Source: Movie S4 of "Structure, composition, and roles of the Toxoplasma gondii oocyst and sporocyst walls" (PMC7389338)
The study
A review of how the walls of the Toxoplasma gondii oocyst and of the sporocysts inside it are built, what they are made of, and what they do in the environment and during infection of a host. A fully sporulated oocyst holds two sporocysts, each with four sporozoites.

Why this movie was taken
To follow one oocyst, cropped from a wider field (Movie S2), in excystation fluid, which partly mimics the host digestive tract. Three-month-old oocysts of the VEG strain were mildly sonicated and placed in a dish of pre-warmed salt solution on a microscope with a 20x lens. The image is transmitted light with no fluorescent marker. Single panel; the white arrow marks one of the two sporocysts in the oocyst. The object at upper right is not identified. The printed clock gives seconds after adding the fluid, 123 to 515 s; interval 1 s, except one 10 s gap between original frames 172 and 173. Frames are repeated in the file. Scale bar 10 µm.

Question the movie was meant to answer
What, if anything, changes in the oocyst, its sporocysts and their contents over time in excystation fluid, and when?

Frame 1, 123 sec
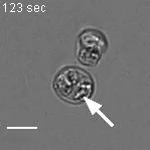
This is a sporulated *Toxoplasma* oocyst, the environmentally resistant stage shed by cats, built as a box within a box: an outer wall encloses two sporocysts, each with its own wall around four infective sporozoites. In other work, the oocyst wall is a tough double layer of cross-linked proteins with glucan and lipids, which excludes most chemicals. The sporocyst wall is made of curved plates joined by sutures, and bile salts with proteases can make these sutures give way, so that the plates curl inward and the sporozoites escape. The fluid here partly mimics those gut signals, and the mild sonication probably helps it get past the outer wall. The experiment asks which barrier yields, and when.

At 123 s both barriers still seem to hold. The oocyst, about 13 µm across, keeps a smooth, continuous outline, and its two sporocysts remain packed inside, the arrowed one against the wall. Their strongly refractile, granular contents probably combine tightly folded sporozoites, their storage granules and residual material, but single parasites cannot be resolved. No sporozoite lies free. Small sonication cracks could be missed at this resolution, and one frame cannot show whether the sporozoites are already moving. The neighbouring body may be a broken oocyst, but it is unidentified.

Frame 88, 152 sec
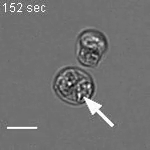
The sporozoites have probably become active while still enclosed. Inside the arrowed sporocyst, the elongated refractile bodies stay still for about 5 s, then change orientation within 1-2 s (128-130 s). They hold the new arrangement for about 10 s and switch again in a single second at 142 s, with smaller shifts up to 152 s. The other sporocyst's contents shift more modestly. The neighbouring body keeps its internal pattern through both switches, so focus drift is a poor explanation.

Sudden switches between still spells fit parasites flexing or sliding past one another in brief bursts. In *Toxoplasma* generally, an actin-myosin motor beneath the membrane drives gliding, and calcium signals switch it on. Bile salts crossing the sonicated wall may have triggered it here, but the sporozoites could already have been moving before the fluid arrived. The whole sporocyst turning inside the oocyst would give a similar picture.

Both barriers still confine the parasites: the oocyst keeps its size and smooth outline, no sporocyst plates visibly curl inward, and no sporozoite is free. Movement therefore precedes any visible opening.

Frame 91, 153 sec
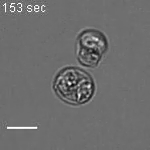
The parasites stay enclosed, and nothing about either barrier visibly changes in this one second. With the marker arrow gone, the previously covered end of the sporocyst can be seen. It is closed and pressed against the oocyst wall, which runs past it without a gap, so no plate has visibly curled inward and no sporozoite is emerging there.

Inside both sporocysts, the refractile granules and bodies differ slightly from a second earlier, while the brightest ones stay nearly in place. This would fit sporozoites making small movements, but the lower part of the neighbouring body changes by a similar amount, so these differences alone cannot be told from small focus or image fluctuations. The case for active sporozoites still rests on the larger rearrangements seen earlier. Any loosening of the sutures by bile salts or proteases, if it has begun, has not yet changed the sporocyst's shape at this resolution.

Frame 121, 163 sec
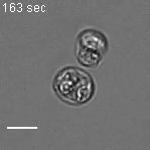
The sporozoites probably made a burst of movement inside sporocysts that still hold them. In the larger-looking sporocyst, the contents barely change from 153 to 156 s. They begin to rearrange by 158 s, the central granules give way to an elongated refractile body at 160 s, and by 162-163 s a curved profile about 4 µm across surrounds a bright spot. This could be a sporozoite bending or turning, or several overlapping, since single parasites remain unresolved. The smaller-looking sporocyst shifts at 159 s too, but largely returns to its earlier arrangement by 160-161 s.

A quiet spell followed by seconds of reshuffling fits intermittent motor activity better than steady drift. The neighbouring body stays steady until 161 s, so focus cannot explain the first part of the burst. It does change at 162 s, so a slight focus shift probably contributes to the last step, and to the softer sporocyst edge.

The oocyst wall stays continuous and unswollen, no plate visibly curls inward, and no parasite is free. If this is motility, it has not yet forced an opening.

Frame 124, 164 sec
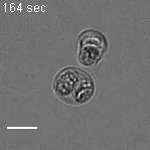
Nothing biological can be read from this one-second change, because the oocyst wall, both sporocysts and the neighbouring body all change together, as they would when the focus is reset. The new focal plane shows the anatomy better. The oocyst wall is a thin, closed shell, and the two sporocysts are separate rounded bodies with a clear space between them and along part of the wall. That space means the sporocysts could shift or roll as whole units, so some earlier reshuffling need not have been parasites flexing.

A bright curved line in one sporocyst could be the edge of a sporozoite or a fold, but it is not evidence of a plate opening. No parasite is free. The neighbour now looks more like a broken oocyst, with a rounded, granular, sporocyst-like body inside a shell that seems to end in a loose edge, though it remains unidentified.

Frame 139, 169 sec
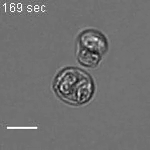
The sporozoites stay almost still in these five seconds, and what changes is mainly the focus. Between 165 and 166 s most granules in both sporocysts keep their places. From 167 to 169 s the focal plane drifts back, and both sporocysts regain nearly the appearance they had at 163 s: the curved and ring-like profiles return in the larger-looking one, and the bright line in the other stands upright again. The neighbouring body returns to its earlier appearance over the same seconds. The profiles are therefore stable structures that went out of focus for a few seconds, perhaps sporozoites folded against one another or viewed end-on.

This quiet spell fits the earlier pattern of short bursts of movement separated by pauses. The oocyst neither swells nor collapses, and the slight corner where its wall meets one sporocyst shows no gap. No plate can be seen curling inward, so neither barrier has visibly yielded by 169 s.

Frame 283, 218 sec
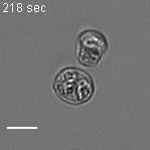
The sporozoites in the arrowed sporocyst have begun to move much more, while those in the other stay comparatively quiet. Until about 207 s both sporocysts are fairly still, apart from one abrupt step at 179-180 s, when the curved profiles in the larger-looking sporocyst give way to stacked bright granules that then shift only slowly. From 208 s the arrowed sporocyst becomes restless: its upright line gives way to a closed oval at 210 s, cross-bands at 214 s and a hook at 218 s. Its second-to-second change is about three times greater than before, with no matching change in its partner or in the neighbouring body. A focus shift would affect all three, so the cause lies inside this sporocyst.

The oval and hook could be a sporozoite bending along the inner sporocyst wall, although turning of the whole sporocyst could contribute. The sporocysts share one oocyst and one bath, yet only one has responded. Perhaps its wall lets the fluid in sooner, or its parasites are readier to move.

The oocyst wall remains closed and unswollen, the sporocysts stay separate, and no plate visibly curls inward. If bile salts or proteases are weakening the sutures, the effect is not yet visible.

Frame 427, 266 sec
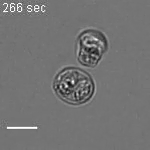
The sporozoites in the arrowed sporocyst keep up their agitation, so this is now a sustained rise rather than a brief burst. The hook gives way to scattered granules by 226 s, a bright curved body at 229-231 s, a rounded granular profile at 234 s, paired bars at 244-248 s, a J-shaped body at 250 s and oblique streaks by 266 s. The pattern changes each second three to four times as much as before 207 s. The bars would fit slender sporozoites lying side by side. The rounded profile could be this ellipsoidal sporocyst seen nearly end-on, so parasite movements may also be tumbling the whole sporocyst.

The larger-looking sporocyst behaves differently. Its contents are steady until 231 s, rearrange in a burst from 232 to 240 s, and then settle, with a bright granule beside a dark spot holding its place to 266 s. That stillness argues against rolling there; the granule might be residual material.

The neighbour's upper part stays steady, so focus drift explains little. The oocyst wall stays closed, with no visible plate collapse or free parasite: about a minute of strong activity in one sporocyst has opened neither barrier.

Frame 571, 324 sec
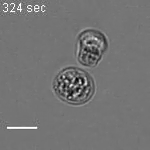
The arrowed sporocyst opens at 280 s and releases its sporozoites inside the closed oocyst. Up to 279 s it still shows as a separate body with restless, finely granular contents. One second later smooth, elongated bodies about 4-6 µm long lie across its place, and at 281 s one crosses toward the other sporocyst while another curves beneath the oocyst wall. They change position every second until 284 s, then slow. The other sporocyst keeps its pattern at 280 s and begins to shift at 281-282 s, so the event started in one sporocyst and then disturbed its partner. The neighbour does not change.

The authors also place excystation here at about 280 s. A free sporocyst filmed in the same bath (Movie S3) burst just as suddenly, within one second, giving similar slender bodies. Such speed suggests a wall already weakened and under strain, giving way at once. In other work the plates separate at their sutures (PMC5027544), but no separated plate can be identified here.

The division between the two bodies fades from 282 s. By 304 s, after about 10 s not recorded, a single mass fills the middle, with a clear rim on the arrowed side. The other sporocyst may be open or merely overlain. The oocyst wall stays closed and unswollen, so release is internal.

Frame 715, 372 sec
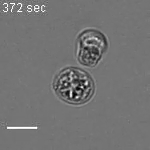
The released sporozoites very probably keep moving inside the oocyst, though more slowly than at their release. The two separate bodies do not reappear, as expected once the arrowed sporocyst has opened. The contents reorganise throughout: long curved streaks at 332 s break into scattered granules by 348 s, a small ring-like profile forms at 356 s, and short rods radiate from the centre at 372 s. The streaks and rods could be slender sporozoites crossing at changing angles, and the ring one seen end-on. Movement is now stronger where the second sporocyst lay than where the first one opened, either because freed parasites have reached it or because its own have become active.

A line beside the oocyst wall, near the opened sporocyst's former place, holds its position throughout. It might be what is left of that sporocyst's wall, or a parasite lying still; no curled plate can be identified. Small granules at the opposite side also barely move, so the whole content is not simply spinning.

The oocyst wall remains closed and unswollen, so the outer barrier still confines the parasites after the inner one has yielded in at least one sporocyst.

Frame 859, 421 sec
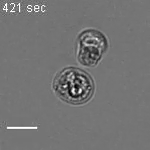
The sporozoites keep moving inside the closed oocyst, calmly at first and then in a burst at about 400-409 s. At 384-396 s an oval profile with an oblique division beside it can be made out on the side away from the opened sporocyst. This could be the second sporocyst, still intact beneath the freed parasites, or a passing alignment of loose ones. It does not undo the release already seen, but it leaves open whether the second sporocyst has also opened.

During the burst the division is lost again in a granular mass, and the line beside the oocyst wall, steady for over a minute, fades. If it was a remnant of the emptied sporocyst, moving parasites have pushed it out of view. A curved band appears at 412 s, and by 421 s a bright horseshoe about 4 µm across surrounds a dark spot, which would fit a bent sporozoite or two lying together.

The neighbour's upper part stays steady, so refocusing explains little. The oocyst wall neither gapes nor swells, and no parasite is outside.

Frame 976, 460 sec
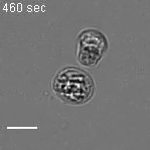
The sporozoites switch abruptly from moderate to very vigorous movement at 438 s. Until 437 s the pattern changes only moderately: the horseshoe opens into two short rods by about 424-427 s, and a small ring stays near one side of the mass. Between 437 and 438 s the whole content is replaced in one second. Repeated large changes follow, with short rods across the centre at 440 s, nested arcs about 4-5 µm long at 446-448 s, arcs flanking the middle at 454 s, and at 460 s a stack of roughly parallel bands. The arcs and bands fit slender sporozoites lying side by side.

The suddenness resembles the first sporocyst's release, and the change includes the region where the second sporocyst lay. The second may have opened at this moment, adding its parasites to the shared space. However, no smooth body is seen leaving a distinct sporocyst this time, so a sudden turn of the crowded contents, or freed parasites becoming more active, remains possible.

The neighbour does not change at 438 s, which rules out refocusing. The oocyst wall neither gapes nor swells, and no parasite has emerged.

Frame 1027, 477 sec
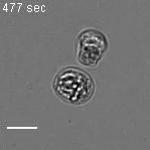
The sporozoites are now at their most vigorous, then suddenly slow down. Between 461 and 472 s their arrangement is replaced nearly every second: bands still lie in parallel at 462-463 s, break into bright spots and small rings by 466 s, form curved bands at 468 s and scatter into granules at 471 s. *Toxoplasma* tachyzoites, a related stage, move through gel at about 0.6 µm per second on average with peaks near 2 µm per second (PMC3906025). Several parasites gliding and flexing together at such speeds could reshuffle a space only 13 µm wide this fast, whereas crowded bodies several micrometres long should diffuse more slowly. The neighbour's steady upper part argues against refocusing.

From about 474 s the parasites calm. Several bright granules keep their places to 477 s, while an arc about 4-5 µm long sharpens beneath the oocyst wall. It could be a bent sporozoite lying along the wall, or part of a sporocyst wall. Such pauses fit motile cells better than passive shaking.

The oocyst wall shows no gap or swelling, and no parasite has emerged.

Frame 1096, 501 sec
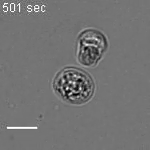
The sporozoites keep moving inside the closed oocyst, but more gently than in the preceding burst, and some barely move. The arc beneath the wall shortens by about 481 s into a bright bar that stays in nearly the same place until 498 s. From 485 to 497 s oblique bright lines, up to about 5 µm long, cross the middle while the granules around them rearrange. The bar and lines could be sporozoites lying still against the wall or one another among moving neighbours. A line could also be an edge of the second sporocyst, if that one is still intact.

Between 499 and 501 s both the bar and the lines give way to scattered granules, and a clear crescent with a thin inner line separates them from part of the oocyst wall. That line might be a remnant of a sporocyst wall, although no curled plate can be identified. The mix of still and moving bodies suggests that individual parasites pause and restart separately.

The neighbour's upper part stays steady. The oocyst wall neither gapes nor swells, and no parasite has emerged.

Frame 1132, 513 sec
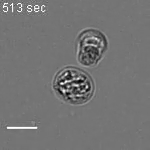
The sporozoites make another short burst of movement and then settle into a side-by-side arrangement. From 502 to 507 s the pattern is twice largely replaced in one second, at 503 and 507 s: short oblique rods give way to a bent line at 505 s, scattered bright spots at 506 s and then, at 507 s, roughly parallel bands across the content. The banding persists to 513 s, though individual bands lengthen, tilt and shift. The longest, about 6-8 µm, matches the length of a sporozoite, but it could also be two aligned end to end. Crowded, elongated cells tend to line up when they share a small space, so the bands fit freed parasites packed together.

The bands cross most of the oocyst's interior, with no clear sign of a separate second sporocyst, although one hidden beneath them cannot be excluded. The thin line inside the clear crescent is lost by 505 s, so it is weak evidence for a sporocyst wall.

The neighbour's upper part stays steady, so refocusing explains little. At 513 s, nearly 400 s after the first frame, the oocyst wall shows no gap or swelling and no parasite has emerged. Release from at least one sporocyst has not been followed by escape from the oocyst.

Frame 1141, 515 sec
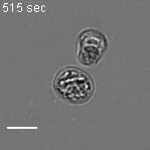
The sporozoites keep moving inside the closed oocyst, but in these last two seconds the activity is uneven. One straight band, 6-8 µm long, keeps the place it has held since about 512 s and sharpens, while the bright spot at its end becomes more distinct. On one side of it, the shorter bands give way to a rounded arch over granules. The band could be a sporozoite lying still among moving neighbours. It might also be an edge of the second sporocyst, since the contents on its two sides differ.

The movie therefore ends with one barrier breached and one intact. The arrowed sporocyst released its parasites at 280 s, whether the second has opened is unresolved, and no separated plate was ever identified. The oocyst wall still shows no gap or swelling, and no parasite has emerged, so nearly four minutes of movement by freed sporozoites has not breached it. Without an untreated control, this movie cannot show that the fluid triggered the activity.

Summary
A *Toxoplasma* oocyst protects its sporozoites with two barriers. In other work, a tough outer wall excludes most chemicals, while the sporocyst wall has curved plates that separate at their sutures during excystation (PMC5027544). Here sonication probably let the fluid past the outer wall.

At 123 s the oocyst held two sporocysts, seen most clearly as separate bodies at 164 s. Until about 207 s their contents mostly stayed quiet, with brief steps of movement. From 208 s the arrowed sporocyst's contents changed three to four times faster, while its partner stayed quiet except at 232-240 s, so the sporozoites in one were probably flexing and sliding hard while still enclosed. At 280 s, within one second, smooth elongated bodies appeared across the arrowed sporocyst's place and moved toward the other: it had opened inside the oocyst. By 304 s the two bodies had become one mass. The freed parasites kept moving, probably by their actin-myosin motor, with another abrupt change of the whole content at 438 s and the fastest turnover at about 460-473 s. Through 515 s the oocyst wall showed no gap or swelling, and no parasite emerged.

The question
The movie answers this well for the arrowed sporocyst: its contents become agitated from about 208 s, and it releases sporozoites at 280 s, the time the authors also give. A free sporocyst in the same bath (Movie S3) burst equally suddenly, at 481-482 s, and freed similar slender bodies. The oocyst keeps its diameter, about 13 µm, and stays closed to 515 s. It is unresolved whether the second sporocyst opens, perhaps at 438 s, and how the wall gave way, because no separated plate can be identified. Nor can the movie show that the fluid caused the movement, because the first 123 s and an untreated control are missing. In the wider field (Movie S2), however, several other oocysts also began rearranging after a long quiet spell, while others stayed still throughout, so focus or passive jostling cannot explain it.

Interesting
1. One sporocyst became active about 70 s before it opened, while its partner in the same oocyst mostly stayed quiet. Each may respond separately, for example if fluid enters one first. I am confident of the timing, but not of the cause. Calcium-reporter sporozoites, filmed with and without bile salts, could test this.

2. The release took about one second after more than a minute of agitation. The parasites' pushing may help break a wall already weakened by the fluid, or the wall may give way by itself. I am confident of the speed only. Filming sporocysts with motility blocked by cytochalasin D would tell these apart.

3. Freed, vigorously moving sporozoites did not breach the oocyst wall in 235 s. In Movie S5, sporozoites leave another oocyst through a gap in its wall, so exit may depend on prior damage. The absence of escape is clear, but only for one oocyst. Longer recordings of many oocysts, with graded sonication, would test this.

